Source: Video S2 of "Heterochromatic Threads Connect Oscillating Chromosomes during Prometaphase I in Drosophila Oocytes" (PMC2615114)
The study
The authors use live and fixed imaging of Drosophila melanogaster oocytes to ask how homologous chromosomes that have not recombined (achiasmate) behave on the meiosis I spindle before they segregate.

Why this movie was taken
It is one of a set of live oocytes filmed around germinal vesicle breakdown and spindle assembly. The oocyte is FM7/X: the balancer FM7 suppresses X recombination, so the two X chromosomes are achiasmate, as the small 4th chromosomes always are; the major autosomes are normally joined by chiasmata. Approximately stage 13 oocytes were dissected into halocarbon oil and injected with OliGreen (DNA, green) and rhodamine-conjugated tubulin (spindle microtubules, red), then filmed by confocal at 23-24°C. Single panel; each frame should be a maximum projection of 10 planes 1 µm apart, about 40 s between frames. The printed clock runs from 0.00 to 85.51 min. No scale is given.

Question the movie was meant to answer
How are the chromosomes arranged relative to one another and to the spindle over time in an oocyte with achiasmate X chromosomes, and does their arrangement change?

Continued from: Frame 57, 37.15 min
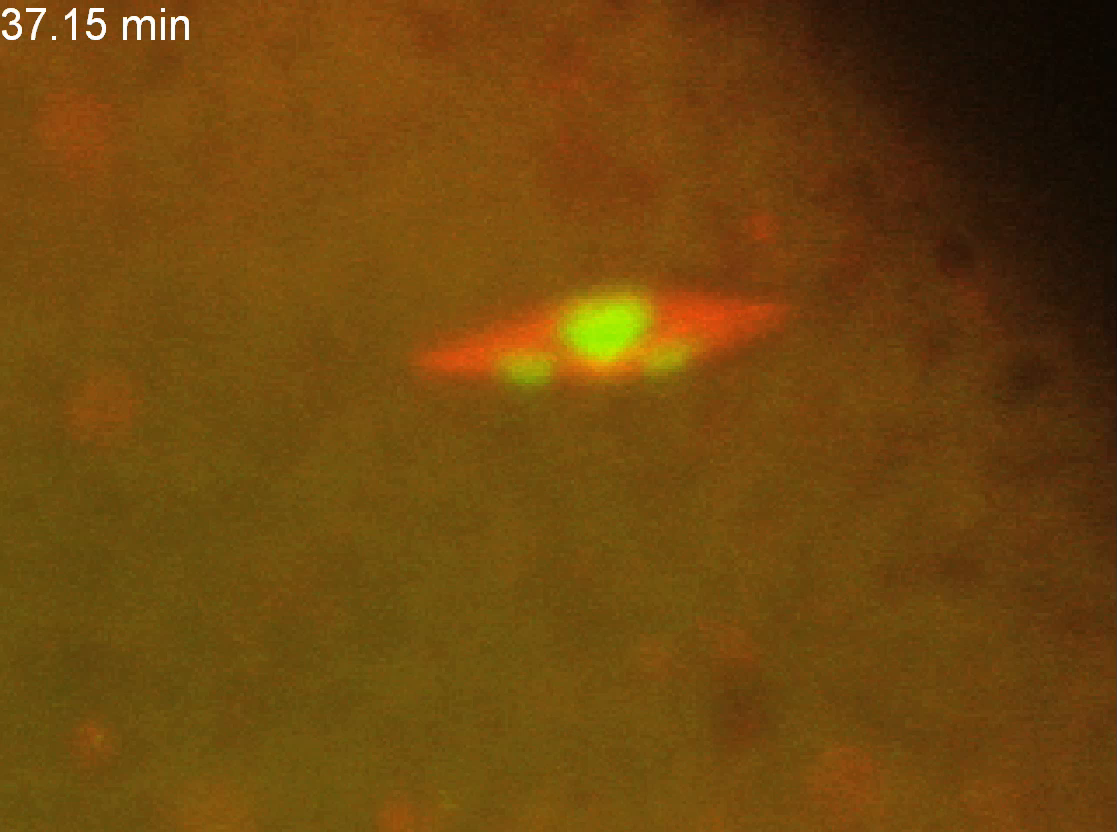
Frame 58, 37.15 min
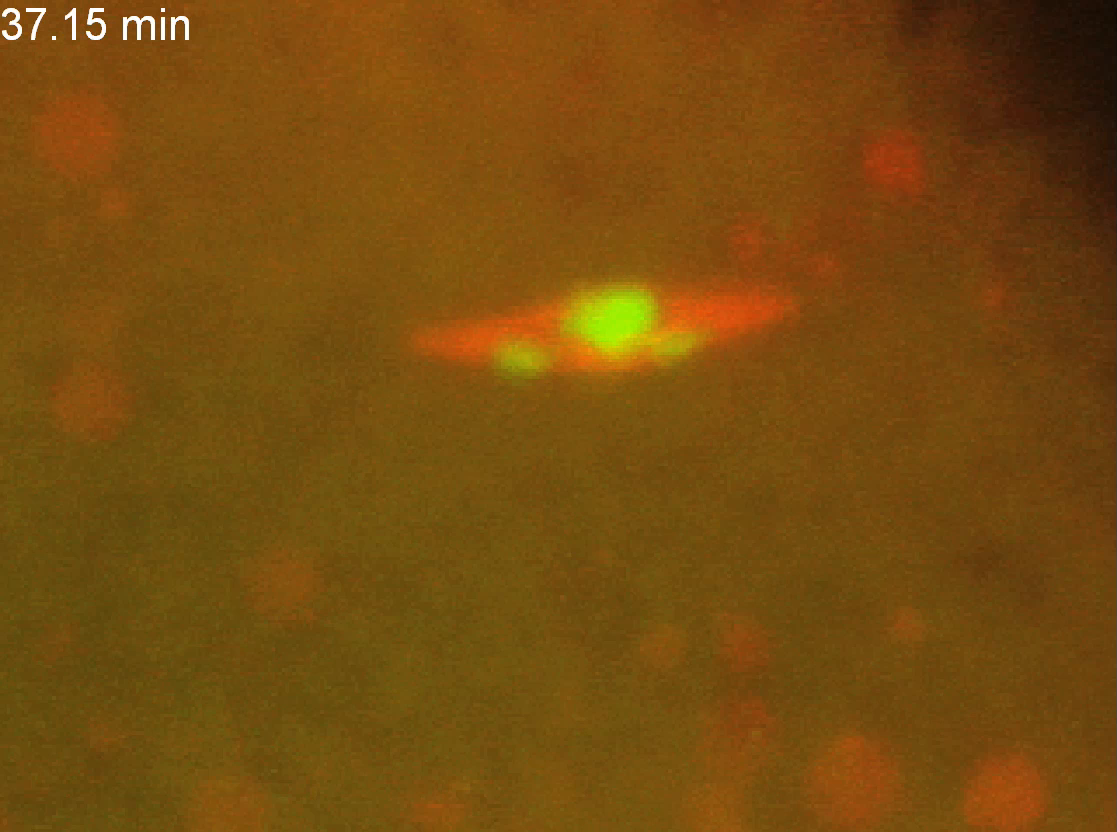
The oocyte holds its new arrangement, with the two presumed achiasmate X chromosomes flanking the compact, probably autosomal mass, and nothing clearly progresses. The clock repeats at 37.15 min while round inclusions come into view and the oocyte edge recedes from a nearly stationary spindle. This is probably another refocused restart, so neither the wider gap to the edge nor the slight change in spindle tilt should be read as movement.

OliGreen shows the same three masses at this new focus, which supports a real separation of the pair. The two smaller masses sit slightly farther apart, but the spindle also measures slightly longer, so they still span just over a third of it; further poleward movement cannot be claimed. Both stay on the same flank of the spindle, as expected if they came from one side lobe and move along neighbouring microtubules. Rhodamine-tubulin still tapers to both poles, and the central mass remains whole, so anaphase has not begun. No separate 4th chromosomes can be made out.

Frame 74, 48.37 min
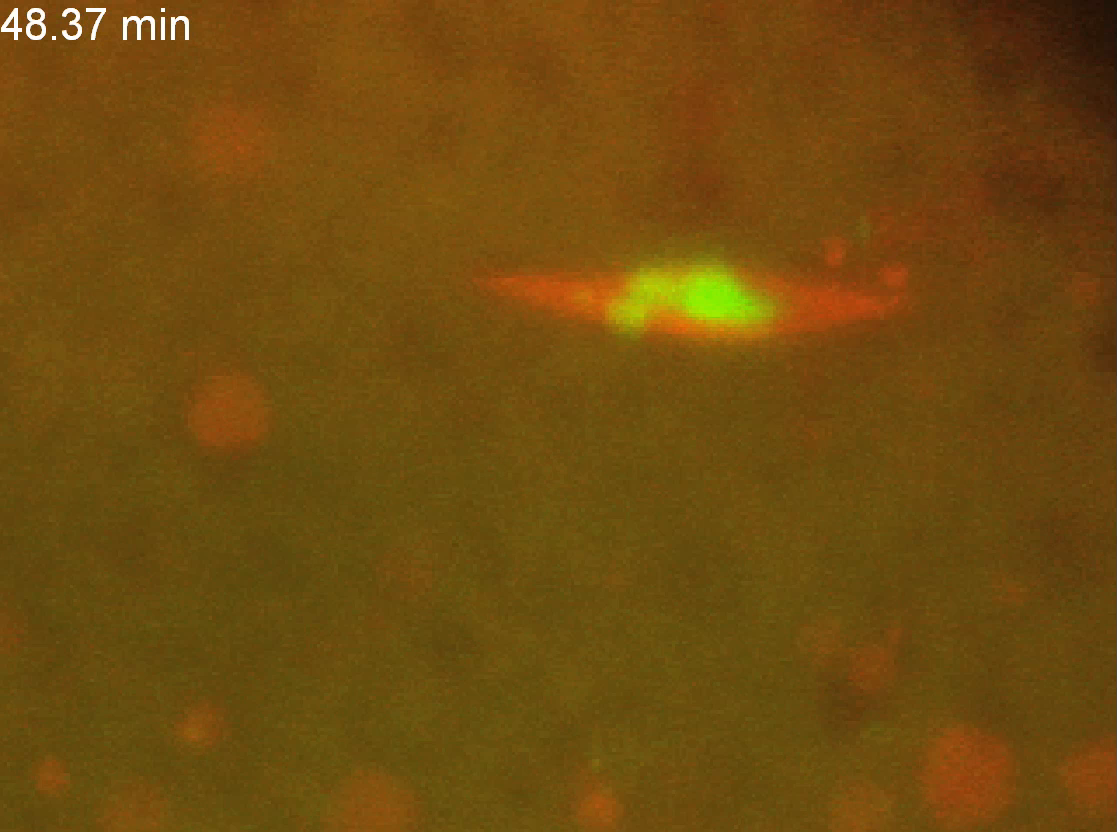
The oocyte's separated chromosome pair proves reversible: the presumed achiasmate X chromosomes draw back toward the main mass. The interior X candidate stands apart at 37 min, then closes on the other chromatin mainly after about 43 min and is joined to it by 46 min; its partner merges with the bright mass's outer flank. The pair's span falls from nearly two-fifths to about a third of the spindle's length. Because the spindle lengthens slightly, its shortening cannot explain the return, though spindle roll could exaggerate the merging.

The central OliGreen mass opens by about 41 min into a bright lobe and a dimmer interior one, probably autosomal bivalents shifting. The dim lobe now bridges to the interior X candidate. Changing microtubule forces, perhaps with a tether between homologs, could pull the pair back, but no tether is resolved. The earlier separation was therefore not a commitment to segregate. A faint speck nearer the interior pole around 46 min could be a 4th, but remains uncertain.

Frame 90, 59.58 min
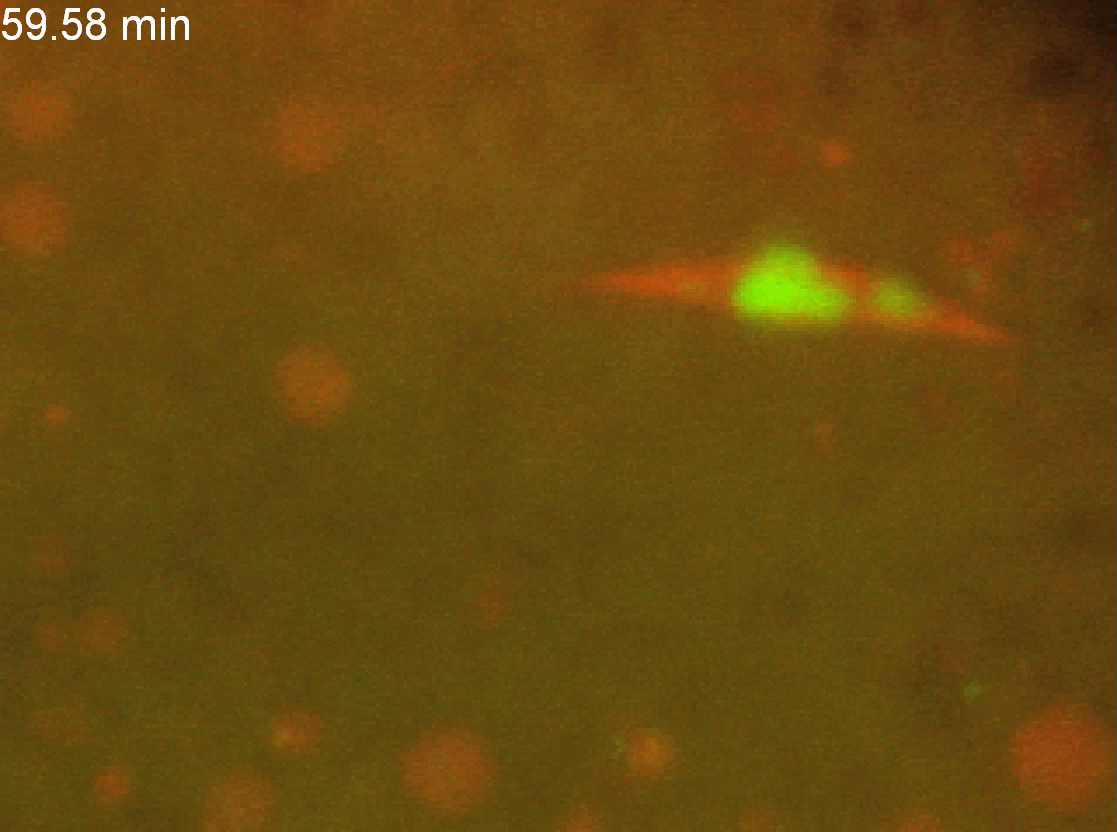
The oocyte's presumed achiasmate X chromosomes move out again, and then only one returns, so their oscillation continues but is no longer symmetrical. By about 52 min OliGreen shows both standing clear of an oval central mass, spanning about a third of the spindle. The interior partner then rejoins that mass within about 2 min, bulges from it slightly near 57 min, and is not distinct at the end. The outer partner remains separate and ends nearly three-quarters of the way from the interior pole to the outer one.

The spindle's length barely changes, so the chromosomes are probably moving along microtubules, each under its own shifting balance of poleward and inward forces. One-sided return does not by itself test for a tether: heterochromatic threads are known to link achiasmate homologs in fixed oocytes, but a DNA dye alone often fails to show their full length [PMC3154956], and none is resolved here. Spindle roll could also hide the interior partner behind the other chromatin.

The central mass goes from oval to a blunt triangle without splitting, as expected if its bivalents shift while chiasmata hold. Anaphase has not begun. A very faint speck in the interior half could be a 4th.

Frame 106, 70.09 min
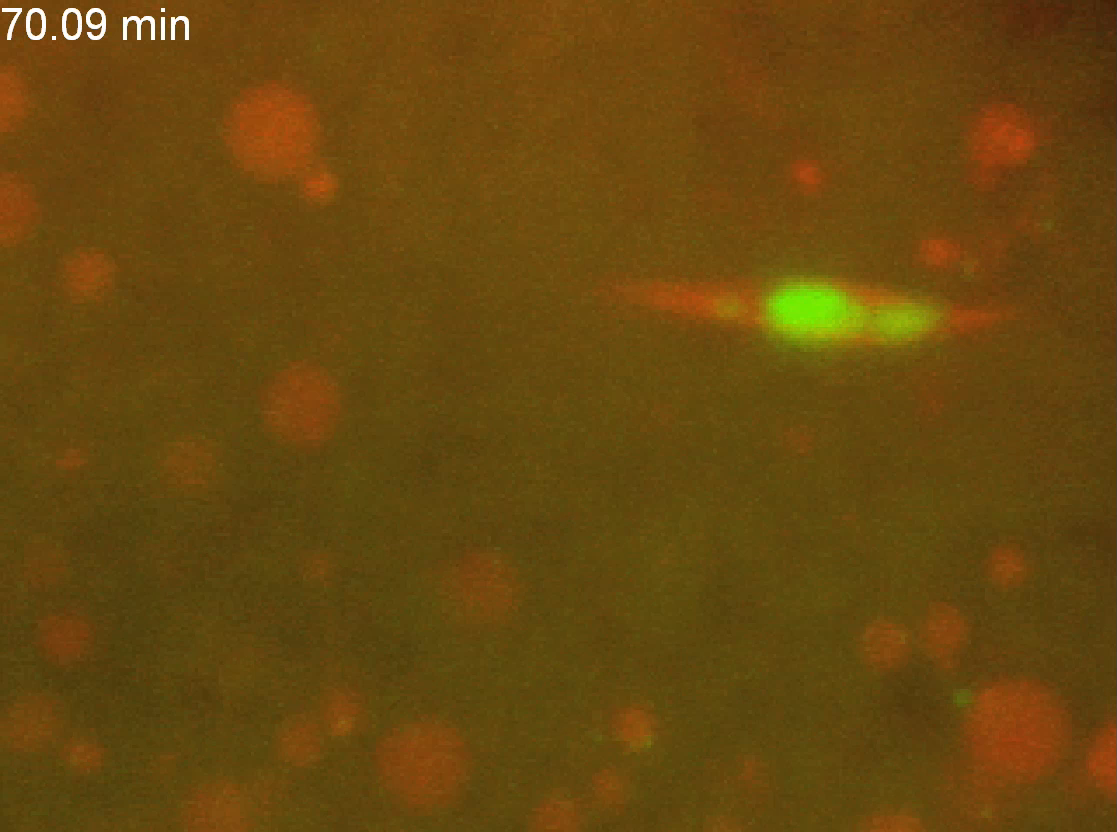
The oocyte's outer X candidate swings in and out of contact with the central mass, and its partner then probably joins it in the outer half of the spindle. OliGreen shows the outer mass touching the centre near 61 to 61.7 min, standing clear near 62.4 min on both sides of a repeated clock time, then linked to the centre by drawn-out chromatin until about 66 min. It is close against the centre at 66 to 67 min, stands clear at 68.7 to 69.4 min, and by 70 min is elongated and bridged to it again, about three-quarters of the way to the outer pole.

No X candidate re-emerges on the interior side. The outer mass holds about a tenth of the chromatin signal until 66 min but just over a fifth from 67 min, while the central mass shrinks by a similar amount and the total stays steady. That doubling is what the second X would add by crossing from the central mass, so both X chromosomes are probably now on the same side. In other FM7/X oocytes homologs are known to share one side of the spindle [PMC2631148]. Spindle roll that uncovers hidden chromatin could contribute. The central mass stays in one piece, so anaphase has not begun.

The interior speck recurs about a third of the way from the interior pole and brightens from 67 min, strengthening its case as a 4th; its partner is not visible. The spindle looks about a tenth shorter and straighter, possibly because of tilt.

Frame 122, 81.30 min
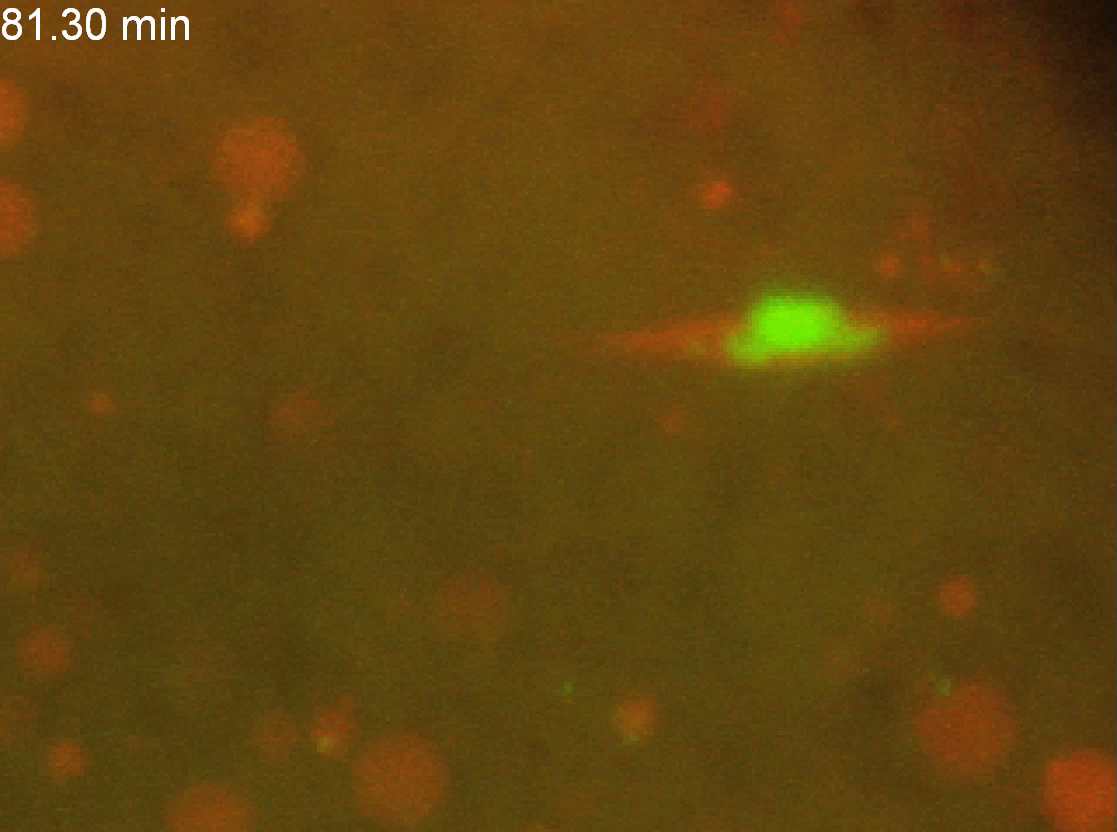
The oocyte's presumed achiasmate X chromosomes return to the centre and then begin moving apart again, now toward opposite poles. OliGreen shows the outer mass closing in by about 72 min, when the chromatin briefly forms two nearly equal lobes, and merging by 73.6 min. An outer shoulder persists, and an interior lobe emerges mainly between 78 and 79 min. By 81 min the two lobes lie along the same flank of the bright central mass, still joined to it.

This fits both partners having shared the outer half-spindle near 70 min. If so, they have probably lost and remade microtubule attachments, restoring opposite orientation, but spindle roll could also have uncovered a hidden partner.

The outer of the two lobes near 72 min holds about two-fifths of the chromatin signal, roughly twice what the flanking mass held just before. An autosomal bivalent may therefore have shifted outward with the X chromosomes, or the masses overlapped in projection. The lobes stay joined and regather into one compact mass, as expected if chiasmata restrain the autosomes; anaphase has not begun. The faint putative 4th still lies poleward of the interior lobe, so that lobe is not simply the speck moving inward. The spindle stays bipolar with only slight shortening and tilt.

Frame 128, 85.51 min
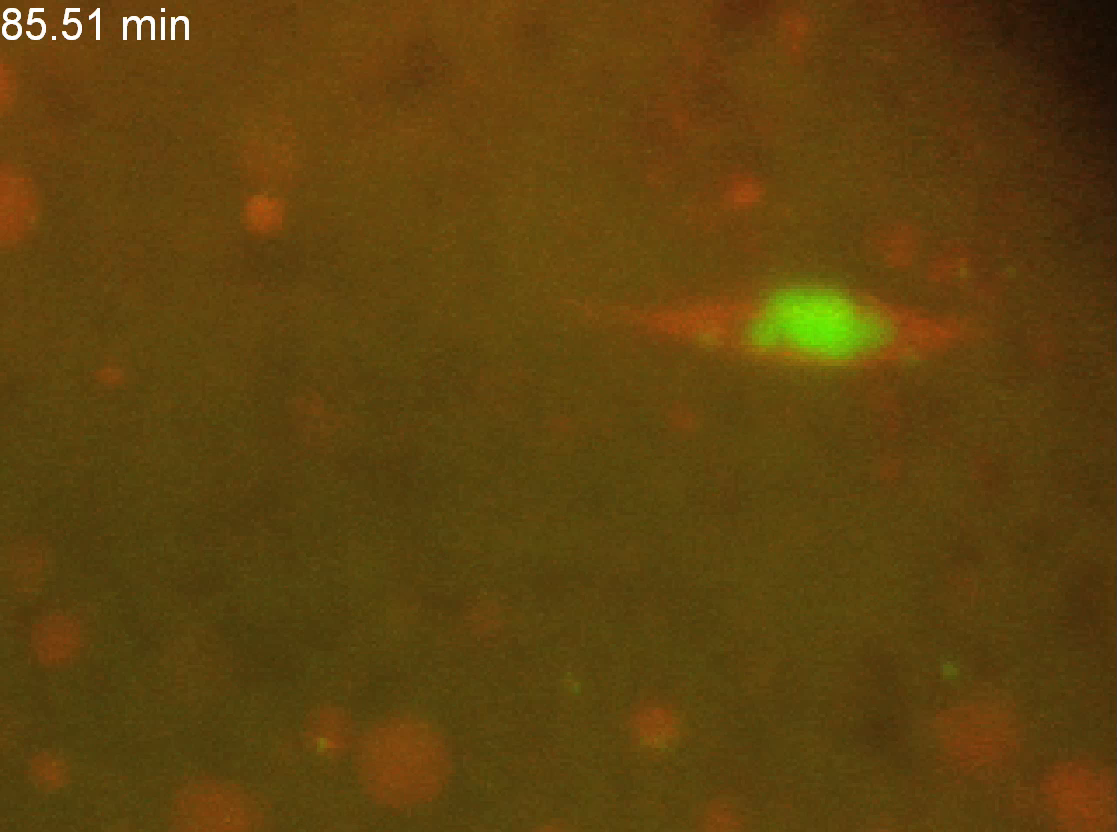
The oocyte ends the movie with its presumed achiasmate X chromosomes drawn back against the autosomal mass, so the latest move apart stalls without becoming segregation. OliGreen shows both flanking lobes pulling in, mostly by 83.4 min, while the spindle does not shorten. By the end the outer lobe has blended into an oblique oval and the interior one is only a shoulder.

Rhodamine-tubulin now borders the chromatin on both flanks, where the central mass earlier bulged past one side. The spindle has therefore probably rolled or its microtubules have re-enclosed the mass, and roll could exaggerate the merging.

The putative 4th stands clear about a third of the way from the interior pole as the lobe withdraws, which supports its being a separate chromosome. A fainter spot in the outer half at the end could be its partner, but is uncertain.

Anaphase has not begun. Drosophila oocytes normally arrest at metaphase I, but four minutes cannot distinguish lasting congression from another inward swing.

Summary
Without centrosomes, the oocyte builds its meiosis I spindle around the chromosomes, while chiasmata and pairing determine how homologs resist poleward pull. At first the chromosomes form one karyosome inside a tubulin-rich territory, whose border fades by about 5 min. Microtubules appear at the chromatin by 7.7 min, and the karyosome becomes lobed by 13 min. The interior pole stays split or blunt until about 22 min, then focuses into a tapered bipolar spindle by 24.5 min.

The chromatin opens into several joined lobes by 27 min. Between 32 and 36 min, two similar masses, presumably FM7 and X, move toward opposite poles as the rest compacts into a probably autosomal mass. The pair draws back by 46 min and separates again by about 52 min. The interior partner then rejoins the centre while the outer one swings in and out. Between 66 and 67 min the outer mass doubles its share of the chromatin, so the partner has probably joined it on the same side. The chromatin briefly forms two nearly equal lobes near 72 min and merges by 73.6 min. Lobes re-emerge on opposite sides by 81 min and withdraw by 85.5 min. The central mass never divides completely, and anaphase is not seen.

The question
The movie largely answers this. Chromosome arrangement clearly changes: one karyosome (0.00 min) becomes a lobed mass on a bipolar spindle (27.34), then a central mass flanked by two smaller ones (37.15). These repeatedly leave and rejoin the centre, together or singly (46, 52, 59.58, 73.6, 81.30), and end gathered (85.51). Because spindle length changes little during the main excursions, chromosomes probably move along it before segregation. In the authors' X/X oocyte, filmed for about 64 min, the chromatin keeps lobes but no mass leaves it, which fits the excursions being a property of achiasmate X chromosomes, though that is one oocyte.

The flanking pair is probably FM7 and X. Each holds about a tenth of the chromatin signal, they share an origin, and the caption to the DNA-only version of this film calls the chromosomes that leave and return achiasmate Xs. OliGreen itself cannot identify chromosomes. Spindle roll may mimic some merging, restarts interrupt timing, and no thread between the homologs is resolved, although such threads are known from fixed oocytes [PMC2631148, PMC3154956]. Achiasmate chromosomes are known to join the others before metaphase arrest [PMC7202005]; the gathered mass at the end could be that or another inward swing, and a single oocyte cannot establish final orientation.

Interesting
1. The tubulin-rich territory stays brighter than the cytoplasm for several minutes after the nucleus has become permeable. The authors' X/X oocyte shows the nucleus start darker than the cytoplasm, then fill and overtake it before its border fades, so this is not special to achiasmate oocytes. In C. elegans oocytes, free tubulin concentrates in the nuclear volume because yolk and mitochondria are kept out of it [PMC11222656]. Confidence is high for the enrichment and low for this cause, or for a role in spindle assembly, here. Test by imaging a membrane marker, an inert dextran and tubulin together.

2. Both presumed X chromosomes probably share the outer half-spindle from about 67 to 70 min, then reappear on opposite sides by 81 min. The outer mass goes from about a tenth to just over a fifth of the chromatin signal while the central mass loses a similar share. Achiasmate homologs are known to sit on one side of the spindle in this system [PMC2631148]; what this oocyte adds is a possible correction within about 12 min. Confidence is moderate for the sharing and low for the correction, because roll or overlap could contribute. Test by live-tagging X and FM7 centromeres separately in 3D, and by perturbing Aurora B.

3. A faint OliGreen speck stays on the interior half-spindle in most frames from about 45 min, which suits a 4th, but similar specks lie in the cytoplasm, some beside the tubulin-positive inclusions (59.58, 85.51 min). Those could be mitochondrial DNA, endosymbiotic bacteria or dye aggregates. Confidence is high that specks exist, moderate that the persistent one is a 4th, and low on the rest. Test with 4th-chromosome FISH, a mitochondrial marker and Wolbachia-free females.

